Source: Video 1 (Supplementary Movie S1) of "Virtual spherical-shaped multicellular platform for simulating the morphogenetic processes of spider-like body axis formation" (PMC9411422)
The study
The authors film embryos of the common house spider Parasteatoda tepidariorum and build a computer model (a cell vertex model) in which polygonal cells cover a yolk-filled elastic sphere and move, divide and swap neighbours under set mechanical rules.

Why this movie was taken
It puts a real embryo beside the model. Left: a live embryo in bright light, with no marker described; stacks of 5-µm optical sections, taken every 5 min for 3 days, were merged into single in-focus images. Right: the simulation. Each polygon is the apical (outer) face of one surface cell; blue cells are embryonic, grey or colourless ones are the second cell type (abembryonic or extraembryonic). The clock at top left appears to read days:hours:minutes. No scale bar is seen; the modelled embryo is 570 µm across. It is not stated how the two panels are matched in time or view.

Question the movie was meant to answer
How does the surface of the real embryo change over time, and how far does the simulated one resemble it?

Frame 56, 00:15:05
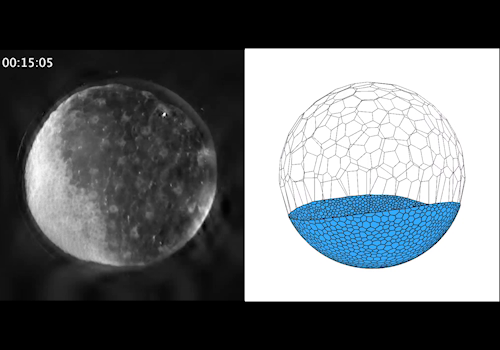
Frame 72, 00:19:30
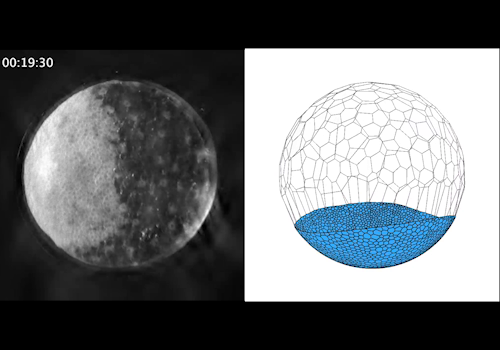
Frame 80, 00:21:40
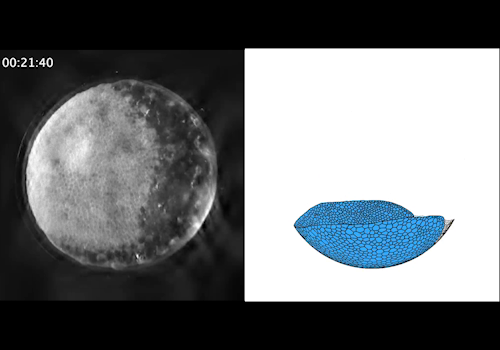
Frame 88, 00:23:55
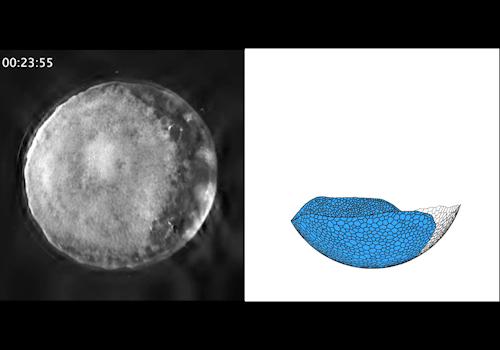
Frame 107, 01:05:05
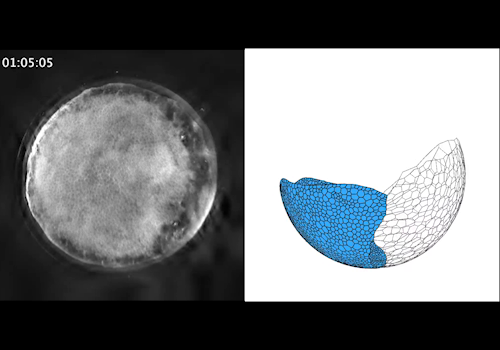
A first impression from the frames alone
The embryo's turn nearly stops as the cumulus starts to migrate, and both motions have the same heading. From about 00:16:30 to 01:02:20 the disc, its border and the covering cells move together, as rotation would produce. Then the border almost stops. The bright cluster keeps going in nearly the same direction and closes its distance to the rim from about 46° to about 20° by 01:05:05 and about 13° by 01:05:55. Rotation and migration are usually treated as unrelated. The hand-over and shared heading could be chance. They could also mean that the cluster's shifting weight turns the embryo, that a force between sheet and yolk drives both, or that the earlier turn biases the migration path. The model's fixed view leaves out any such coupling.

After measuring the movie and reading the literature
Spider embryo turns face-up before organiser cells migrate
In the one live spider embryo filmed, the visible surface turns about 80 degrees inside its stationary envelope until the middle of the germ disc faces the camera, most of this turn is over about three hours before the axis-organising cell cluster sets off, and the cluster then travels roughly, within about 10 to 40 degrees, in the direction the disc had been turning.

The limits come first. This is one live embryo, one turn and one migration; no other movie of the paper shows the same stage alive. The tests that would show a cause (many embryos, known gravity direction, yolk tracking, blocked migration) could not be run.

A spider embryo gathers its cells into a disc and then loses its radial symmetry when a small cluster beneath the disc, the cumulus, crawls to the rim. The first reader saw that the embryo turns, that the turn fades as the cumulus leaves, and that both motions share a heading.

The turn is real. Between about 17 and 26 h on the clock, one rigid rotation accounts for 94-100% of tracked surface patches, and disc and covering cells fitted apart give nearly the same vector. Six of six fixed marks stay within a pixel, so neither stage nor envelope moves.

In the sheet's own frame the cumulus stays within about 3 degrees from 21 h, when it first becomes trackable, to 26 h. It leaves at 26.25 h at about 13 deg/h, and its distance to the rim falls from about 45 to 15 degrees. The hand-over is softer than described: about 85% of the turn is complete by 23.1 h, three hours earlier, and about 97% at departure.

The headings agree loosely. On the sheet they differ by 11-42 degrees in 18 of 18 intervals of this one turn, always to the same side. In the camera frame the difference runs from 42 degrees one way to about 20 the other. Random headings would agree within 25 degrees about one time in seven.

Why the turn stops is not known. The cumulus's resting site goes from 82 to under 10 degrees from the viewing axis and stays until at least 32.7 h. Settling with a lighter disc uppermost is my inference. Yolk leaving disc cells would suit it. But camera direction is not given, a righting law fits worse than a steady turn that stops, a 55 degree roll is unexplained, and apparent motion returns at 37-40 h.

The idea that the cluster's shifting weight turns the embryo is contradicted here: the turn came first, and the moving cluster was accompanied by only about 1 deg/h. That the turn biases the heading is neither excluded nor supported beyond chance.

The paper describes the migration, not the turn. The nearest paper opened, a review, calls the second axis possibly stochastic. What is left as new is a measured turn in one embryo. Embryos whose cumulus stays put after ptc knockdown would test it: if they turn and stop alike, the turn owes nothing to migration.

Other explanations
A. The cluster's shifting weight turns the embryo. For: both go broadly the same way. Against: about 97% of the turn precedes onset, and while the cluster moves more than 30 deg at 13 deg/h the embryo tilts at only about 1 deg/h. Not seen: the cluster before 21 h. About 3%.
B. A common sheet-yolk force drives both. For: disc slightly faster than outside (10.1 vs 8.4 deg/h at 17 h), which limb errors or disc spreading would also give. Against: migration comes when sheet motion is nearly gone. Yolk motion not measured. About 5%.
C. The turn, or the orientation it was made in, biases migration heading. For: sheet-frame difference of 11-42 deg in 18 of 18 intervals of the single turn. Against: one embryo, about 14% by chance, a consistent one-sided offset, looser agreement in the camera frame. About 10%.
D. Stage drift, focus or splicing. Against: six of six marks within 1 px; no repeated or jump frames in 55-125. Under 2%.
E. Disc growth or condensation, not rotation. Against: covering cells move with the disc and one rigid vector fits. Under 3% for 17-26 h; the leftward motion at about 9-14 h may well be condensation (poorer fits).

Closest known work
Nearest opened: PMC7082966, a review saying it is not known whether axis direction is set in advance and that a stochastic model has been proposed for the second axis. Same question of heading; no rotation. Left as new: a measured turn of one embryo before migration, and its loose shared heading.
PMC5574703 (opened): cumulus migration and its loss after Pt-ptc RNAi, in live videos from stage 3; no match for 'rotat' or 'gravity'. Its Video 1C would be the right test but was not available here.
PMC4982120 (opened): live disc condensation with yolk extruded from disc cells, a possible reason for a lighter disc (my inference); no passage on turning.
PMC7128004 (opened): in a tarantula, gravity settles dense yolk at stage 1, reversed on inverting the egg; yolk layering, not embryo rotation.
PMC9574639 (opened): a section drawn with the disc uppermost; no rotation in the passages found. PMC3141654 (opened): Cupiennius cumulus migrates about 90 deg; no embryo turning. PMC4618530 (opened): no match. Akiyama-Oda and Oda 2010 was not read. Four searches aimed at rotation or gravity found nothing closer.

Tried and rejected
A two-frame gap with a 7 px search missed the fastest rotation (few good matches at 18-22 h); replaced by one-frame steps and a 9 px search, then checked with motion-predicted 2- and 3-frame gaps. A cap fit to the rim for the disc centre was rejected: only right, top and bottom rim is visible, the half-angle was unstable and the fit flipped pole at frame 102. Several fits put the cumulus 14-26 deg from the cap centre before it moved, so an off-centre start cannot be excluded; 'disc middle' here means the cumulus's resting site. A pure righting law was not preferred over constant-turn-then-stop. Motion at 9-14 h and 37-40 h was not interpreted as rotation.

